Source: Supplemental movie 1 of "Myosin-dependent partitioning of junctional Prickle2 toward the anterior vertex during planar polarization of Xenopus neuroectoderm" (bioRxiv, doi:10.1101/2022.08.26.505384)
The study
The authors film a tagged planar cell polarity protein, Prickle2 (Pk2), in the presumptive neuroectoderm of Xenopus laevis gastrulae, follow it along the apical junctions between cells, and test whether non-muscle myosin II activity matters for its behaviour.

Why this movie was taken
It is the basic description of Pk2 in living tissue without myosin perturbation. Embryos were injected with RNA for mNeonGreen-Pk2, and the dorsal tissue was cut out at stage 11 (mid-gastrula) and imaged as an explant on a spinning disk confocal with a 63x oil objective. Frames are maximum projections of z stacks. One greyscale panel is shown; the signal should be mNeonGreen-Pk2, brighter where there is more of it. The printed clock runs from 0 to 24 min over 25 frames, so about 1 min apart. There is no scale bar, and the anterior-posterior axis is not marked in the frames.

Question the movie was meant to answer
How is Pk2 distributed along the cell junctions, and does that distribution change over time?

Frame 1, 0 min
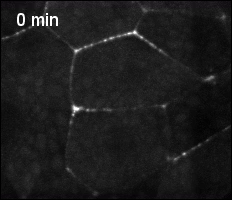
The presumptive neuroectoderm is an epithelial sheet whose cells share apical junctions and meet at vertices of three or more cells. In other planar-polarised tissues, Prickle, a cytoplasmic protein, binds Vangl at the membrane on one side of each cell, while Frizzled and Dishevelled gather on the opposite side of the junction. Each complex stabilises its partner across the junction and excludes its rival within the cell, giving neighbours a common axis. In Xenopus this pathway helps orient the cell rearrangements that narrow and lengthen the dorsal tissue. Actomyosin also pulls on these junctions, so tension could influence where Pk2 collects; this movie gives the unperturbed baseline.

At the start, Pk2 is already unevenly distributed. It forms discrete puncta along some junctions, probably clusters of polarity complexes, and is concentrated at several vertices. The central cell has two adjoining Pk2-rich junctions but a fainter lateral one, and along its opposite junction Pk2 is strong near one vertex and sparse toward the other. This suggests early or partial polarity, but with no marked axis I cannot call it anterior or posterior. Nor can one frame show which cell supplies the Pk2 at a shared junction; uneven RNA inheritance could also make junctions differ.

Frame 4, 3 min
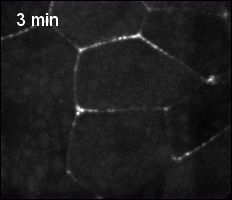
Pk2 clusters are being carried along the central cell's Pk2-rich junction toward the vertex it shares with the adjoining rich junction. A pair of bright puncta near mid-junction closes on that vertex minute by minute, and the clusters ahead of them crowd into a nearly continuous band, leaving finer, fainter puncta behind. The whole sheet drifts slightly, but these puncta move relative to their own vertices.

The junction keeps nearly the same length, so overall shortening cannot explain the crowding. Probably the membrane or cortical actomyosin flows along it, or one part contracts while the rest stretches. Local binding and loss of Pk2 could add to the change, and without a myosin marker I can't separate these.

On the opposite junction, Pk2 patches hardly move and remain biased toward the same vertex, where the bright cluster partly resolves into separate lobes. The difference between rich and poor junctions therefore persists while the clusters within them rearrange over minutes.

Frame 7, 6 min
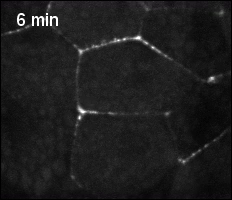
Pk2 transport along the central cell's rich junction has stalled, and the crowding it produced is loosening. The bright pair of puncta stops closing on the vertex and holds its distance while the nearly continuous band ahead thins into separate clusters. Junction length barely changes, so the earlier movement now looks like a brief pulse rather than steady flow. That fits intermittent cortical contraction followed by relaxation, though this is a guess without a myosin marker.

Small Pk2-positive spurs now project from this junction into the neighbour's side. They may be neighbour-side Pk2 on membrane folds, protrusions or endocytic intermediates, but projected deeper membrane could look similar.

At the brightest vertex on the opposite side, the lobes first merge, then one punctum separates along the lower neighbour's lateral junction. Pk2 clusters can therefore split within and around a vertex. The patches along the opposite junction do not share the stall. The outer one creeps slowly toward the bright vertex, now about 10% closer than at the start, while its distance to the far vertex holds. Movement on the two junctions is therefore not in step, and the bias toward the bright vertex persists.

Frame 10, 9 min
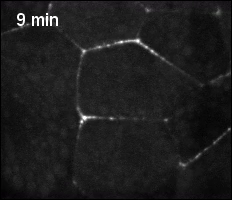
The central cell is narrowing across its Pk2-rich junction and lengthening along its Pk2-poor lateral one. The rich junction shortens by roughly 7%, mostly by 8 min, the opposite junction by about 4%, and the poor one lengthens by 10-12%, as unequal junction tension would produce; pulling by neighbours could do the same.

Nearly all the lateral growth appears beside the bright vertex. Pk2's lobe on that side of the vertex is drawn out along the lateral junction from 7 min, and by 9 min leaves a small punctum at a new bend. The stretch from there to the other end is about as long as the whole junction was before, so the vertex seems to have moved away and left some Pk2 where it had been.

Pk2 crowding has resumed. Clusters near the shared vertex close in first, then pack into an almost continuous band by 8-9 min, while spacing farther back changes less. On the opposite junction the outer patch also moves closer to its bright vertex. The spurs have gone, so they were transient, and the punctum on the lower neighbour's junction moves back toward the main cluster. The large aggregate beside the adjoining junction's far vertex disappears between 7 and 8 min, by dispersal, internalisation or leaving the imaged depth.

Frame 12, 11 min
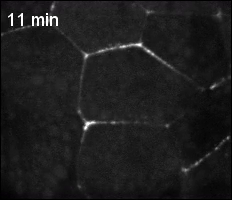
Pk2 transport along the central cell's rich junction has paused again. Its main clusters hold their distance from the shared vertex, junction length is nearly constant, and individual puncta blur into short streaks by 11 min. Small spurs return on the neighbour's side. They also appeared during the earlier stall and were gone once crowding resumed, so they may be slack membrane as the cortex relaxes, though two episodes are thin evidence.

The poor lateral junction lengthens by only about 3%, but its bend sharpens. The short segment between the small Pk2 punctum and the bright vertex grows by a third or more, while the long one keeps its length. The vertex is therefore still moving away from the punctum; tension pulling on the vertex or membrane added beside it would both fit.

At the bright vertex, the outlying lobe grows brighter at 10 min, then fuses with the main cluster into a band wrapping the corner, so Pk2 is being redistributed around the vertex. The opposite junction shortens by about 3%, and its outer patch moves some 6% closer to this vertex, so the pause is not shared.

A bright aggregate reappears beside the adjoining junction's far vertex between 10 and 11 min. The earlier disappearance was therefore not necessarily permanent loss; reassembly or return into the imaged depth fits.

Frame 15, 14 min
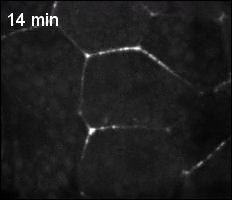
The central cell is remodelling again, with much of the change near the bright vertex. Its Pk2-rich junction shortens by about 6%, mostly by 13 min. The Pk2-poor lateral junction lengthens by about 11%, almost entirely in the short segment between the small punctum and the bright vertex, which grows by some 40% while the longer segment barely changes. Length is thus gained only beside the moving vertex; stretching there, new junction forming behind the vertex, or a local attachment at the punctum could each explain that.

At the bright vertex, Pk2 lobes wrapping the corner coalesce by 13 min into one compact cluster. The opposite junction shortens by about 5%, all of it on this side: its outer patch ends about 15% closer to the vertex while the part beyond holds its length. Local cortical contraction probably draws vertex and clusters together; pulling by the lower neighbours could also shift the vertex.

On the rich junction, spurs shrink to one by 13 min and vanish by 14, as Pk2 clusters pack near the shared vertex. This third episode fits slack membrane, though a spur briefly outlasts the shortening. On the adjoining junction, clusters separate from that vertex, so flow is not uniformly vertex-directed. The far aggregate has faded again by 12 min.

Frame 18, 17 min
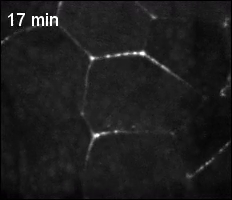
Pk2 continues moving toward the same vertices, even with almost no overall junction shortening. On the central cell's rich junction, the cluster nearest the shared vertex closes on it by about a third and the trailing one by roughly 10%, minute by minute, while the stretch behind lengthens and the whole junction holds its length to within 1-2%. This fits contraction near the vertex with stretching farther back. By 17 min the band resolves into closely spaced beads beside a rounder vertex cluster, without spurs; Pk2 can therefore separate into clusters without the junction visibly slackening.

At the bright vertex, the compact cluster elongates along the opposite junction from 16 min, and by 17 min nearly joins the nearest punctum. The next punctum also ends about 10% closer, although the whole junction holds its length, so local contraction probably strengthens the vertex bias; Pk2 recruitment could also contribute.

The short lateral segment grows again, by roughly a quarter, while the longer one does not, so the lateral junction still gains length only beside the bright vertex. Faint puncta inside the opposite junction may be vesicles or deeper membrane.

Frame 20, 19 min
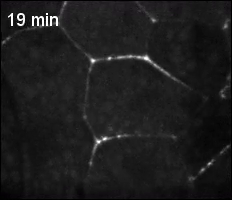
The central cell's Pk2-rich junction is now re-extending, undoing some of its earlier narrowing. It lengthens by about 6% over two minutes. The trailing Pk2 cluster, after closing on the shared vertex, is left about 7% farther from it, mostly after 18 min. The adjoining rich junction meanwhile shortens by roughly 6%, though its far vertex is faint, so contraction there may be pulling the shared vertex across. Relaxation of the first junction could also contribute.

Pk2 beads on both rich junctions merge into smoother streaks by 19 min, and a tiny spur returns beside the trailing cluster. Crowding is therefore not simply tied to shortening, and slack alone explains spurs poorly when the junction is lengthening.

At the bright vertex, the compact Pk2 cluster dims by 19 min as the neighbouring punctum on the opposite junction brightens; Pk2 may be shifting between them. That junction keeps its length and bias. The short lateral segment again stretches (about 8%) more than the long one.

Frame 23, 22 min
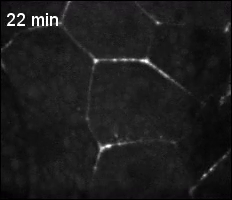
The central cell's Pk2-rich junction is contracting again, reversing the brief re-extension. It lengthens a little more until 20 min, then shortens by about 5% over the next two minutes, ending about 4% shorter than at 19 min, and its bow flattens, as rising tension would produce. The trailing Pk2 cluster closes on the shared vertex by roughly 12%, fastest between 21 and 22 min, while the stretch behind it lengthens. The leading cluster reaches the vertex and merges with it by 22 min, so transport can deliver Pk2 into the vertex cluster. Behind it, the smooth Pk2 streak resolves into beads, so those clusters stay distinct as they are carried along. The adjoining rich junction hardly changes length.

At the bright vertex, the compact cluster and its neighbouring punctum fuse into a wedge by 21 min and partly separate by 22. The opposite junction shortens by about 4%, and the next punctum ends some 10% closer while the part beyond it keeps its length. Pk2's bias toward this vertex therefore persists through repeated merging and splitting. The short lateral segment grows by another fifth or more, again unlike the long one. Faint Pk2 specks inside the opposite junction, one drawn into a streak by 22 min, could be vesicles or membrane folds.

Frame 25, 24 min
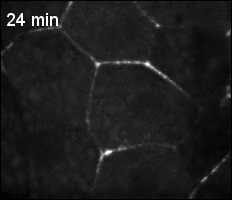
Pk2's pulse toward the shared vertex is ending. By 23 min the central cell's rich junction shortens by 2-3% and its trailing cluster moves roughly 6% closer; both then hold, while distinct beads blend into a more continuous band beside a compact vertex cluster, though slightly softer focus at the end could help blend them. This again fits intermittent contraction, here without obvious re-extension.

At the bright vertex, the elongated Pk2 cluster compacts by 24 min, its peak now just along the opposite junction while the corner dims. The short lateral segment grows another 10% or so, mostly in that last minute, while the longer one does not, so the vertex is still moving away from the punctum at the bend. The outer punctum on the opposite junction holds its place. Pk2 specks beside that junction shift by 23 min and fade by 24, so vesicles, folds and focus changes all remain possible.

Over the movie, Pk2 stays enriched on the same junctions and vertices while its clusters move, merge and split within minutes. The net movement is toward the shared vertex on the rich junction and toward the bright vertex on the opposite one. Episodes of movement alongside shortening suggest a mechanical contribution, but this unperturbed movie cannot show that myosin II drives it.

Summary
Planar polarity complexes are thought to stabilise partners across junctions and exclude rivals within each cell, keeping Pk2 asymmetric while its clusters remain mobile. At 0 min, Pk2 is already punctate, rich on some of the central cell's junctions and at several vertices, and weak laterally. Clusters on one rich junction move toward a shared vertex in bouts (about 0-3, 6-9, 11-17 and 20-23 min), separated by pauses and one re-extension (17-20 min); the leading one merges into the vertex by 22 min. On the opposite junction the movement is steadier: the outer Pk2 patch ends about 45% closer to the bright vertex, while its distance to the far vertex hardly changes. Several bouts coincide with junction shortening, which fits cortical contraction near the vertices.

Meanwhile the central cell narrows and lengthens. From 0 to 24 min its rich junction shortens by about 17% and its opposite junction by about 19%, nearly all of the latter in the part next to the bright vertex. The poor lateral junction grows by nearly 60%. This resembles the shape change of convergent extension, but I see no clear neighbour exchange.

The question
Pk2 is unevenly distributed both between and along junctions. It forms puncta, bands and vertex clusters, with strong and weak junctions around one cell (0 min). That broad pattern persists at 6, 14, 19 and 24 min, while the clusters within it move, merge and split over minutes. The net change is movement of Pk2 toward particular vertices on both the rich and the opposite junction, though not everywhere: clusters on the adjoining junction move away from the shared vertex at 11-14 min.

The movie answers the descriptive question clearly for these few junctions, but only partly for the tissue. There is one field, no marked axis, no membrane reference and no way to assign Pk2 to one side of a junction. Uneven expression and changes in focus may contribute to brightness. The frames do not show what drives the movement.

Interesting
1. Nearly all the lateral junction's growth lies between the bend at the small punctum and the bright vertex; the longer segment nearly matches the whole junction at 0 min. The punctum separates from the vertex cluster at 7-9 min, which favours the bend being the former vertex position, with Pk2 left behind. An attachment, or a vertex with a Pk2-poor junction hidden from view, is still possible. The uneven growth is fairly certain, its cause is not. A membrane marker plus laser cuts on either side would distinguish these.

2. Pk2-rich junctions shorten while the poor lateral one lengthens. In the later Xenopus neural plate, Pk2 is likewise enriched on shrinking junctions and depleted from elongating ones, in time with actomyosin (PMC6115189). Pk2 could mark or promote contractility, or shortening could concentrate Pk2. I am confident of the match for this cell, not for the tissue. Co-imaging myosin and membrane, then perturbing myosin or Pk2 separately, would test the direction.

3. Transient spurs appear beside rich junctions, often during pauses but once during lengthening (19 min). They could be folds, protrusions or endocytic intermediates. Confidence is low. Mosaic labelling, faster z stacks and endocytosis inhibition would help.

